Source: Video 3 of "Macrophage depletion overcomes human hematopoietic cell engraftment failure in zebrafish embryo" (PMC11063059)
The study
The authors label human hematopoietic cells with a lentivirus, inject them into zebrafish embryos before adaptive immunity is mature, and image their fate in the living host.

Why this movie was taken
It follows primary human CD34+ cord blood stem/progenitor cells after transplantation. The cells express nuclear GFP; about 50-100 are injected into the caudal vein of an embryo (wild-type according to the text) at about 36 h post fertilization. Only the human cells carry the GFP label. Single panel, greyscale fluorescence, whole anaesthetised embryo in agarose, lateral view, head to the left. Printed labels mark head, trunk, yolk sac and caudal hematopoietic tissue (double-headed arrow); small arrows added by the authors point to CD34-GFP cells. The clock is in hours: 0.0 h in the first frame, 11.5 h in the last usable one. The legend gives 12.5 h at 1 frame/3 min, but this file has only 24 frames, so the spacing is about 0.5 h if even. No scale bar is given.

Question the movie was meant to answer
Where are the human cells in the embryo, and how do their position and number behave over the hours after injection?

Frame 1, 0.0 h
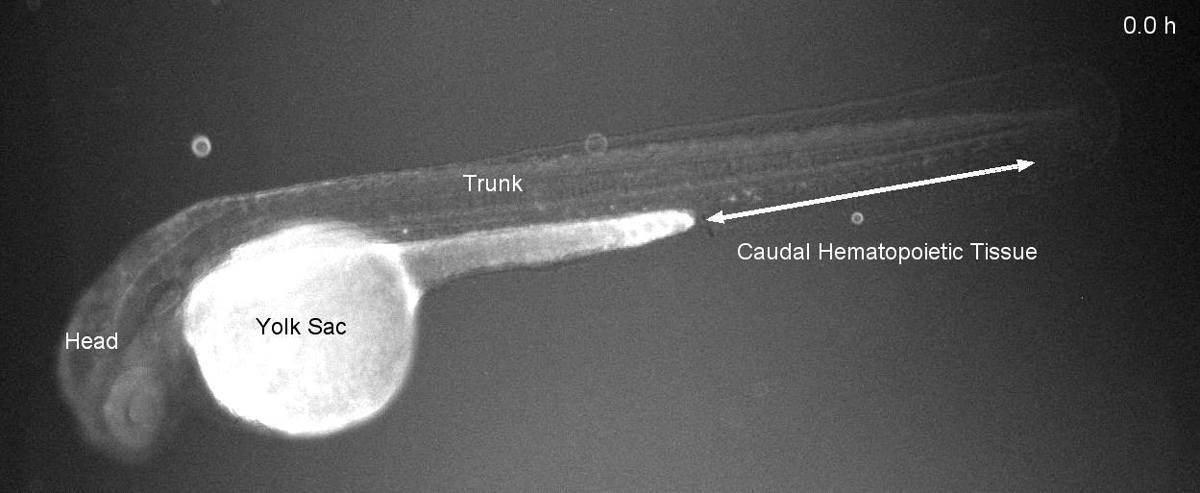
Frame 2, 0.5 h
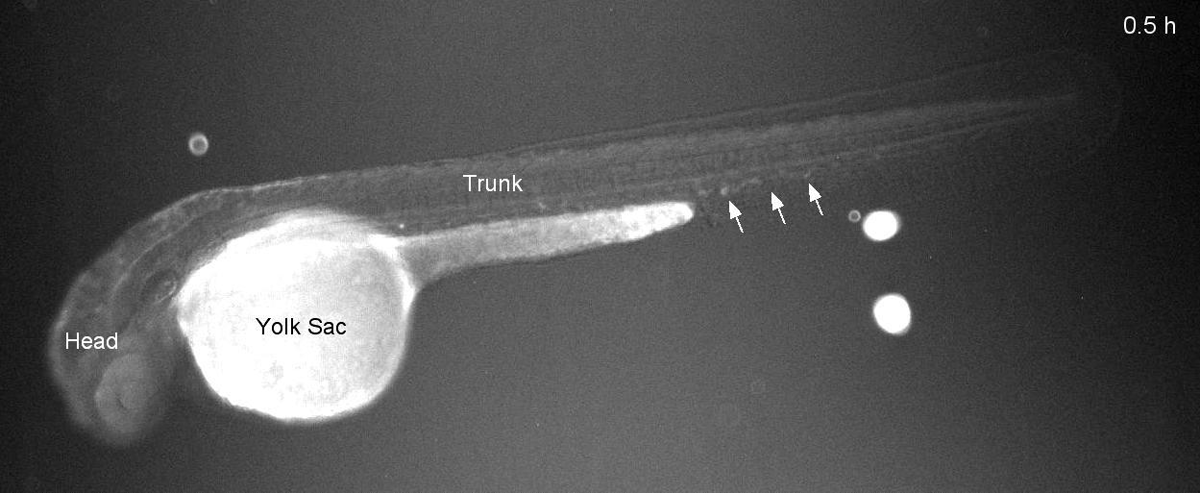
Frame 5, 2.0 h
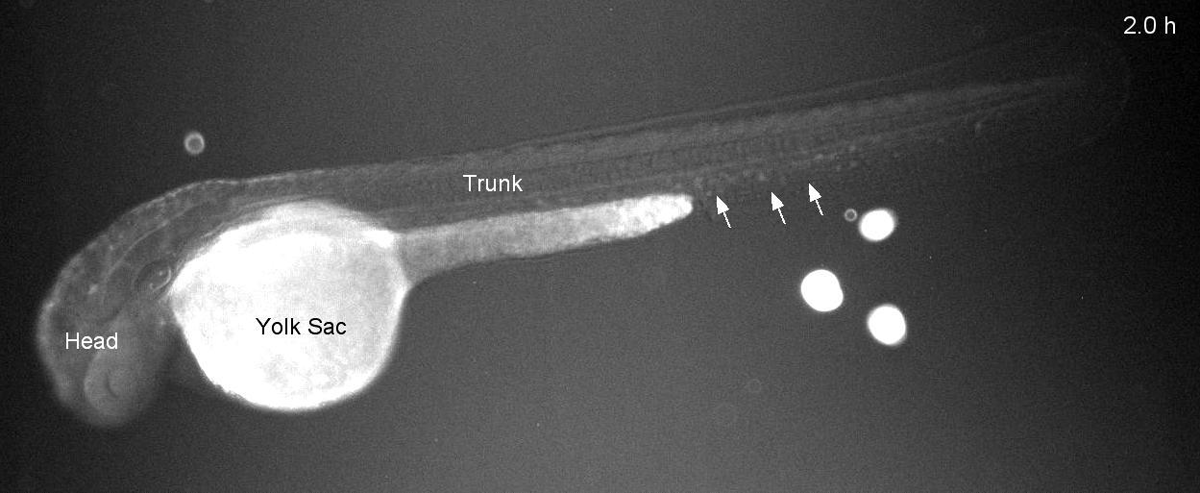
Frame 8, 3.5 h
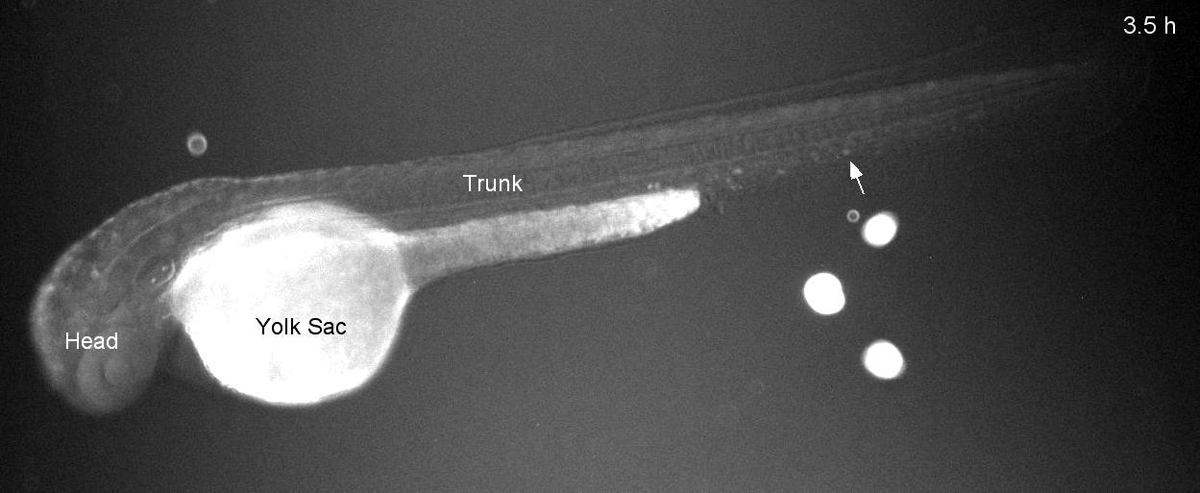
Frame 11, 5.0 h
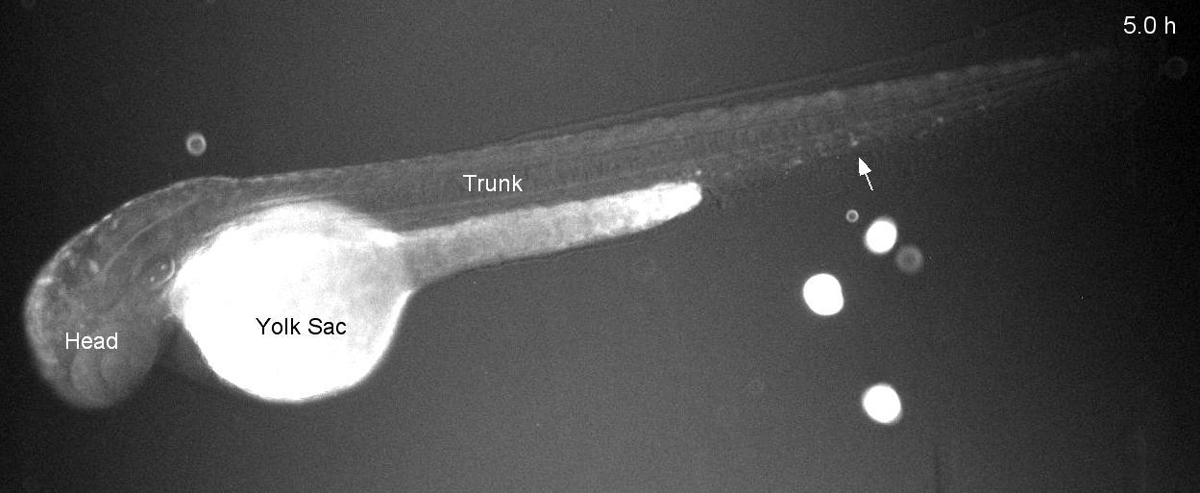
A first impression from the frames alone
One candidate human cell travels tailward for hours, then stays fixed to the tissue for the rest of the movie. Seen: the point shifts tailward by about 0.1 mm over the first 3.5-4 h, more than the tail stretches, then keeps its place in the tissue to 11.5 h. Inference: a change from movement to arrest suggests a capture event, by adhesion, wedging in a narrowing channel or uptake by a resident macrophage, rather than trapping only at injection. Travel against the usual venous direction makes simple rolling unlikely. The legend speaks of circulation and disappearance, which does not describe this track.

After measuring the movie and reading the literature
Two bright spots creep tailward, then stop
In one zebrafish embryo injected with human blood stem cells, two bright spots in the tail blood-forming tissue appear to creep slowly tailward for 4-6 hours (about half a micrometre per minute) and then stop moving along the growing tail, but the movie cannot show whether they are human cells, host macrophages carrying them, or host cells.

What could not be tested comes first: this movie has one grey channel, half-hour gaps, no vessel or macrophage label and no uninjected control. It cannot say what the moving spots are or why they stop.

Human cord-blood CD34+ cells carrying nuclear GFP were put into the caudal vein of a 36 h zebrafish embryo. The first reader saw one spot in the caudal hematopoietic tissue (CHT) move tailward and then stay. The pixels agree, with corrections.

The tail grows during filming, so I measured growth from muscle and notochord texture (17 % over 11.5 h; stretch control) and expressed positions in tissue coordinates. Spot A moved 44 px tailward in the first 4 h, about 105 um if the Fig. S2 scale bar applies, or 0.45 um/min. It gained about 4 px more by 7 h, then stayed within 1.5 px along the axis. Growth and drift do not explain this. Between 6.5 and 7 h it jumped about 13 um ventrally, a hop or a swap, so 'fixed' holds only along the axis. The first two frames are weak, the motion is uneven, and a hot pixel overlaps it at 2.5-3 h.

A second spot, B, moved about 42 px tailward between 1 and 6 h and held until 10.5 h, then slipped slightly headward. The authors' arrow moves from A to B at 8 h. At least five other lasting spots never travelled, so this is two spots in one embryo, not a general rule. Because A slowed while B still travelled, common tissue sliding is unlikely. Scrambled positions rarely (at most 0.35 %) give a chain as smooth as A's; B was not tested, and a succession of cells remains possible.

The speed fits a crawling cell. Video 2 has a Jurkat cell at similar speed, but moving headward. Macrophages sit against and around CD34-GFP cells in the tail by 2 h, so carriage by a macrophage is at least as likely as a crawling stem cell. A host fluorescent cell is also possible. The argument from venous flow is weak, since A began just below the notochord, near the artery's position.

The paper describes circulation and disappearance, without tracks, and says rare CD34+ cells persist in CHT pockets. Another group has reported human CD34 cells rolling, tethering and lodging in pockets within 9 h. Motion followed by lodging is thus known; only the slow tailward creep of two spots may be new.

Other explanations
Replacement of different cells at successive positions (about 23 %; most exposed before f6 for A, at f7 for B). For: 0.5 h gaps, 12 px jump f5-f6, weak f1-f2, ventral jump f14-f15, B missing at f7 and never tested. Against: chance chains <=0.35 % for A, though those nulls do not model a stream of cells stopping at neighbouring sites.
Host autofluorescent or pigment cell migrating (about 20 %). For: host spots on head and back brighten through the movie, stationary distal CHT spots appear from about 6 h; PTU blocks melanin only (established knowledge); no uninjected movie. Against: A and B are present early and are arrowed by the authors.
Ventral tissue sliding relative to the axis (about 5 %). For: cannot be tested early. Against: notochord-level residuals within 1 px/step; from f9 ventral residuals are 0 while B moves 103 to 124 px and A barely moves.
Stage drift, tail growth or repeated frames (<2 %): removed by embryo-based registration; no repeated frames.
Passive venous rolling (<3 %): far too slow for flow transport (inference).

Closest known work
PMC6008850 (opened), nearest: human CD34 cells injected at 52 hpf adhere in the CHT, roll and tether along the caudal vein, are in vessels at 2 h and in perivascular pockets by 9 h; about 50 % remain at 13 h. Same: human CD34 cells, CHT, movement then lodging on a similar time scale. Left as new: a slow tailward creep over 4-6 h of two spots, with a stopping time, none of which is in the passages read.
PMC11364250 (opened in passages): human leukaemia cells in the larval CHT extravasate and have macrophage contacts up to 10 h, with very few phagocytosis events. Different: leukaemia cells, later stage.
PMC11063059 (source, opened): macrophage phagocytosis of CD34-GFP cells in the tail; no tracking.
PMC6262816 and PMC9524573 (not opened, abstract only): murine marrow chimeras; macrophages contacting or engulfing endogenous stem cells.

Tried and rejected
Tail stretch as the whole explanation (rejected: 44 px remains). Stage drift (rejected: embryo-based coordinates). Hot pixel as the whole spot at f6-f7 (rejected: spot is broader and leaves it by f8). Whole-CHT sliding (disfavoured after f9, untestable before). Chance linking of A (disfavoured); B not tested. The arrow as one cell's identity (rejected: switches at f17). A general tailward migration of CHT spots (rejected: at least 5 other lasting spots do not travel). Searches on pigment cells and plexus arrest gave nothing closer.

